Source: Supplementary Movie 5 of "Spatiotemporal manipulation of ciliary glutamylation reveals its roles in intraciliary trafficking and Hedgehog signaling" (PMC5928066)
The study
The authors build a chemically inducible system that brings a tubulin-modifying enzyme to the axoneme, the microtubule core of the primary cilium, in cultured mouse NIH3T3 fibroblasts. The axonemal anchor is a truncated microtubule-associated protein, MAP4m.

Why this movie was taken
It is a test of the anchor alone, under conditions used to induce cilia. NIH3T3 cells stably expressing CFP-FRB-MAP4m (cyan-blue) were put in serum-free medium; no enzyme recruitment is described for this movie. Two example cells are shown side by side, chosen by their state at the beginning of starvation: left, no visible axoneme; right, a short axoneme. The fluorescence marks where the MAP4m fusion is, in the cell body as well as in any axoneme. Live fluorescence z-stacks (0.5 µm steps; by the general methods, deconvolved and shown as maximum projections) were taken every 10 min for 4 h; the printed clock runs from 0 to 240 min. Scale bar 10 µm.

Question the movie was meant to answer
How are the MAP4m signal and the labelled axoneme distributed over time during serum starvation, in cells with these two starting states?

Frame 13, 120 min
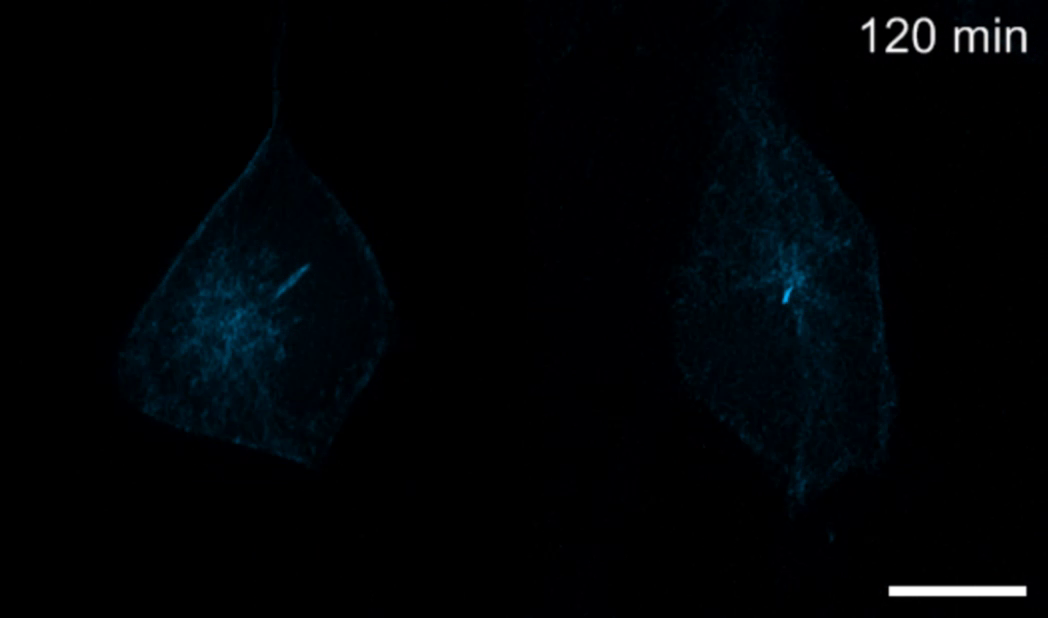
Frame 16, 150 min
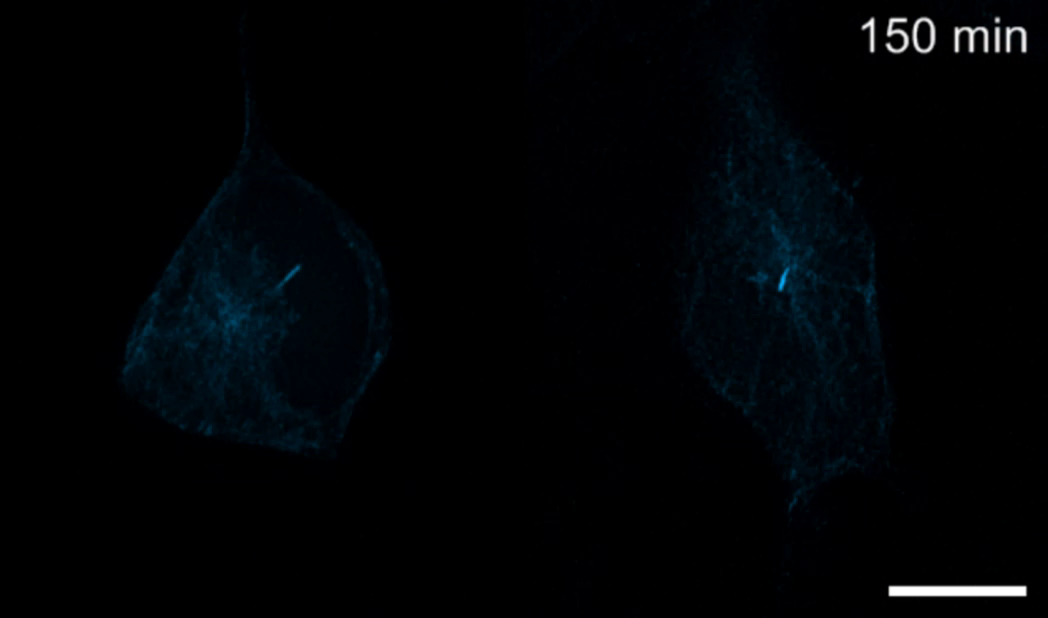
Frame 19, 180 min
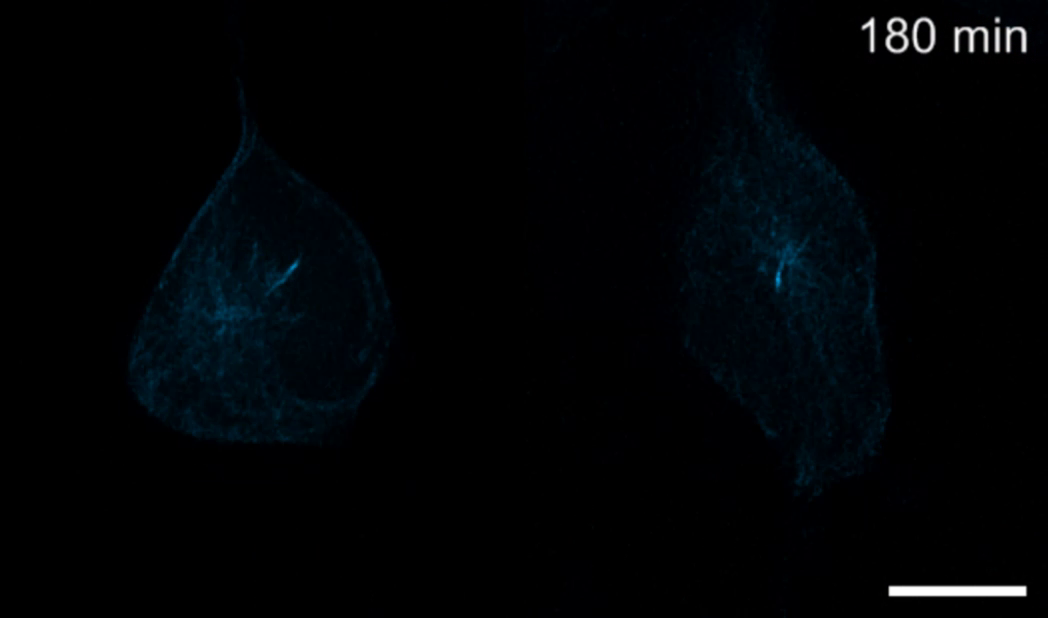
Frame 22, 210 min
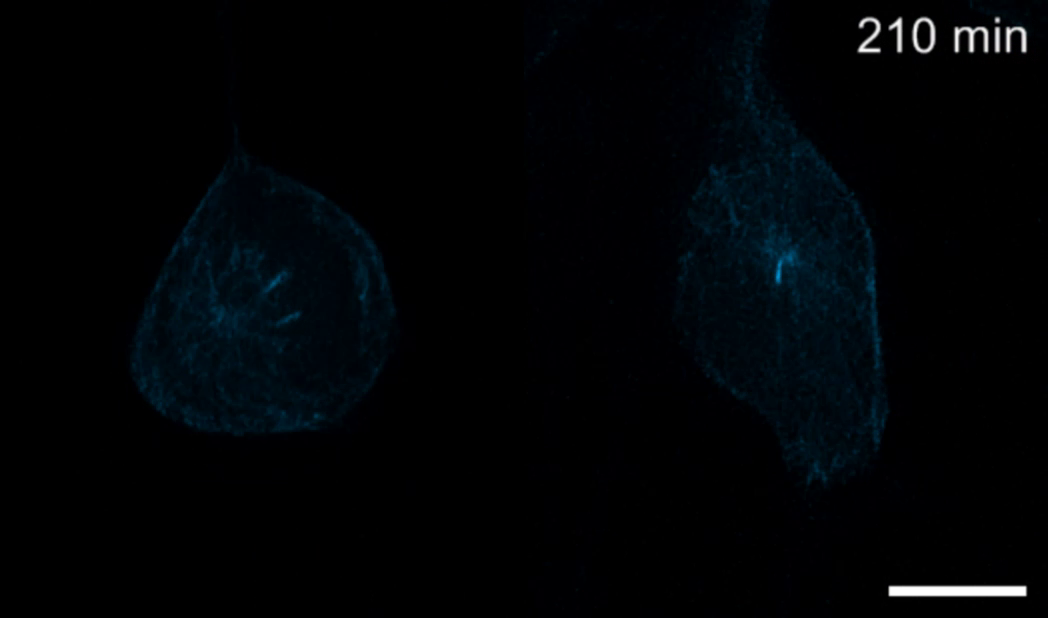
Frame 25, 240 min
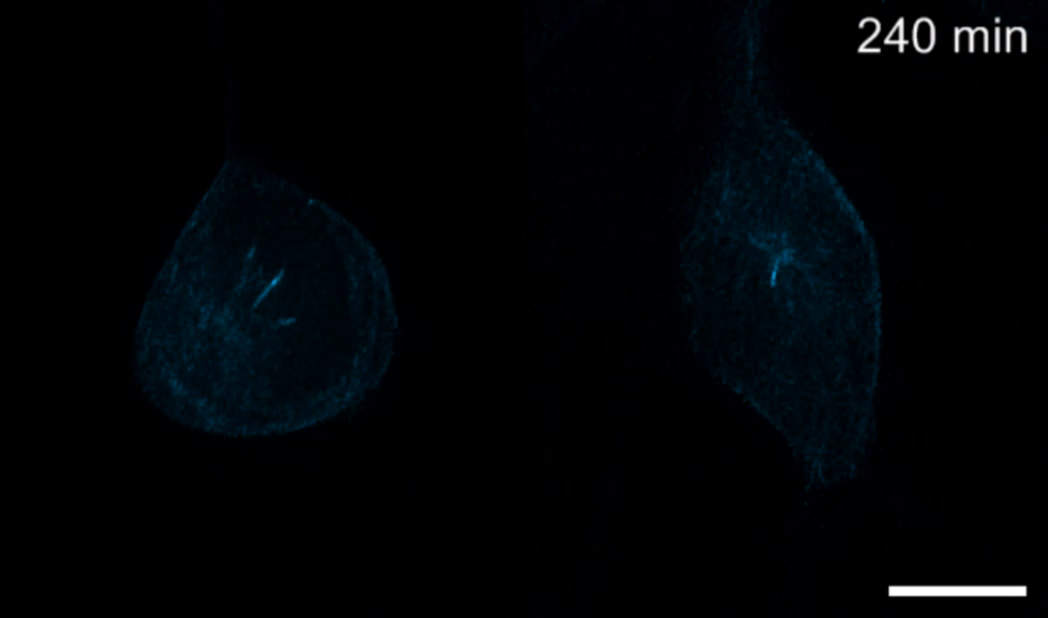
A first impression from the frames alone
The probable new axoneme stands 3-4 µm from the microtubule aster, yet points roughly at it. Seen: the left cell's persistent MAP4m rod never joins the aster, although its long axis runs back to within about 1-1.5 µm of the aster's centre. The right cell's rod is rooted in its aster throughout. Known: an axoneme grows from the mother centriole, and the centrosome usually also organises radial microtubules. Inference: the mother centriole may have separated from the main organising centre, a proximal stretch may carry too little MAP4m or lie at another depth, or the rod may be a stabilised cytoplasmic bundle whose inner part is unlabelled. Each reading changes what a rod of anchor signal means in the cell chosen to show axoneme appearance.

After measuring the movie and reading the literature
Presumed cilium core stands apart from microtubule aster
In one of the two cells filmed, the bright rod taken to be a growing cilium core stays 3-4 µm from the star-shaped microtubule array it points towards, and without a marker for the cilium's base or membrane the movie cannot show whether it is a cilium or a microtubule bundle in the cell body.

What is missing comes first: no basal-body, membrane or Golgi marker and no z-stack, so neither the rod's identity nor the cause of the gap can be tested here. The figure of this experiment, Supplementary Fig. 10, could not be displayed.

An axoneme grows from the mother centriole, which normally also anchors an interphase aster (PMC6290075). The right cell fits: its MAP4m rod begins 0.7-1.6 µm from the aster's brightest point in 24 of 24 frames. The left cell does not. In 10 of 10 late frames (16-25) the rod's near end is 3.2-4.4 µm from the aster centre, mean 3.8, while its axis misses that centre by about 1 µm and 11°. The geometry is thus confirmed in 1 of 2 cells. In the gap, axis signal is within 9% of rod peak in 9 of 10 frames and 22% in one; most values are slightly positive, so a faint link remains possible.

The aim is not fixed: 14-15° off in frames 4-5, 24-43° in frames 6-11, 2-17° afterwards, although the early array has no sharp centre. The rod lengthens from 1.6 to 3.2-3.4 µm, then measures 1.8-2.8 µm from frame 14. Fainter bars stand along the same nuclear edge: one in 5 of 5 frames 21-25, another in 6 of 8 from frame 18. They could suggest bundles, but the right cell has secondary ridges as strong in single frames, so this is weak evidence.

A link labelled at any depth would be projected into the gap, so depth alone does not explain it (inference). Two readings remain almost level. An axoneme based to the side of the brightest array, about 50%: the rod is the top ridge in 16 of 16 frames, the anchor is validated in other, 24 h starved cells, and Movie 3 has a rod with no visible aster. A cytoplasmic bundle, about 45%: companions, the broken line of frame 7, later shortening, and contrast varying more than in the right rod (CV 0.28 against 0.15). True separation of mother centriole and organising centre is about 15%, within the first.

Among other movies, 0 of 3 usable show the gap, and Movie 2's marked cilium is rooted; none covers early starvation. The passages read of text, legends and review do not mention it; Figs 1 and 3 do not show it. Centrin, ARL13B and a Golgi marker in stacks would decide.

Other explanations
(1) Cytoplasmic microtubule bundle, e.g. along the nuclear edge: about 45%. For: companion bars at similar radius (1 in 5 of 5 frames, 1 in 6 of 8); rod starts at the array's rim and in frame 7 is part of a longer broken line; it shortens and changes aim. Against: brightest ridge in 16 of 16 frames and present for 3.5 h; comparable single-frame ridges exist in the right cell, so companions are weak evidence.
(2) Mother centriole truly separated from the main organising centre: about 15%, a sub-case inside the 50%. Untested.
(3) Weakly labelled proximal stretch or faint link reaching the aster: about 15%, spread over the cilium and bundle readings. For: slightly positive signal in the gap in 9 of 10 frames. Against for a cilium: MAP4m reaches the base in Movies 2-4, and the whole would be about 6 µm against the paper's 4 h mean near 1.6 µm.
(4) Display, projection or compression artefact: about 5%. Against: right cell in the same frames measures as rooted in 24 of 24.

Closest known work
Nearest opened: PMC6290075 (passages): asters are anchored at subdistal appendages of mother centrioles, and losing that anchorage by FSD1 depletion impairs transition-zone assembly. Same: cilium base and aster expected together. Left as new: one live, unperturbed cell in which a rod presumed to be an axoneme stands apart from its aster; the presumption is untested.
PMC7348834 (opened, passages): review; the centrosome shifts away from the substrate on serum starvation, and microtubules also form at the Golgi. No lateral gap of an axoneme in the passages read.
PMC12863304 (opened, passages): bundles close to the nucleus under paclitaxel; drug-induced, no MAP4m.
PMC10657992 (abstract only): two cilia per brain endothelial cell. PMC10232483 (abstract only): MAP4 fragments on microtubules in vitro.
Papers recalled on MAP4 in axonemes and centrosome migration in ciliogenesis were not found and are not evidence, so the literature check is incomplete.

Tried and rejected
Orientation voting for the aster centre: unstable in both cells. Inner-versus-outer brightness as base/tip test: outer brighter in 13 of 16 frames left and 14 of 16 right, so uninformative. Depth alone: insufficient in a projection (inference). 'The rod gradually turns to the aster': dropped, because frames 4-5 were already at 14-15°. Companion bars as strong proof of a bundle: weakened, because the right cell has equally strong single-frame ridges. Companion fits in frames 13-20 jump between filaments, so onset is approximate. Supplementary Fig. 10 image: not viewable.

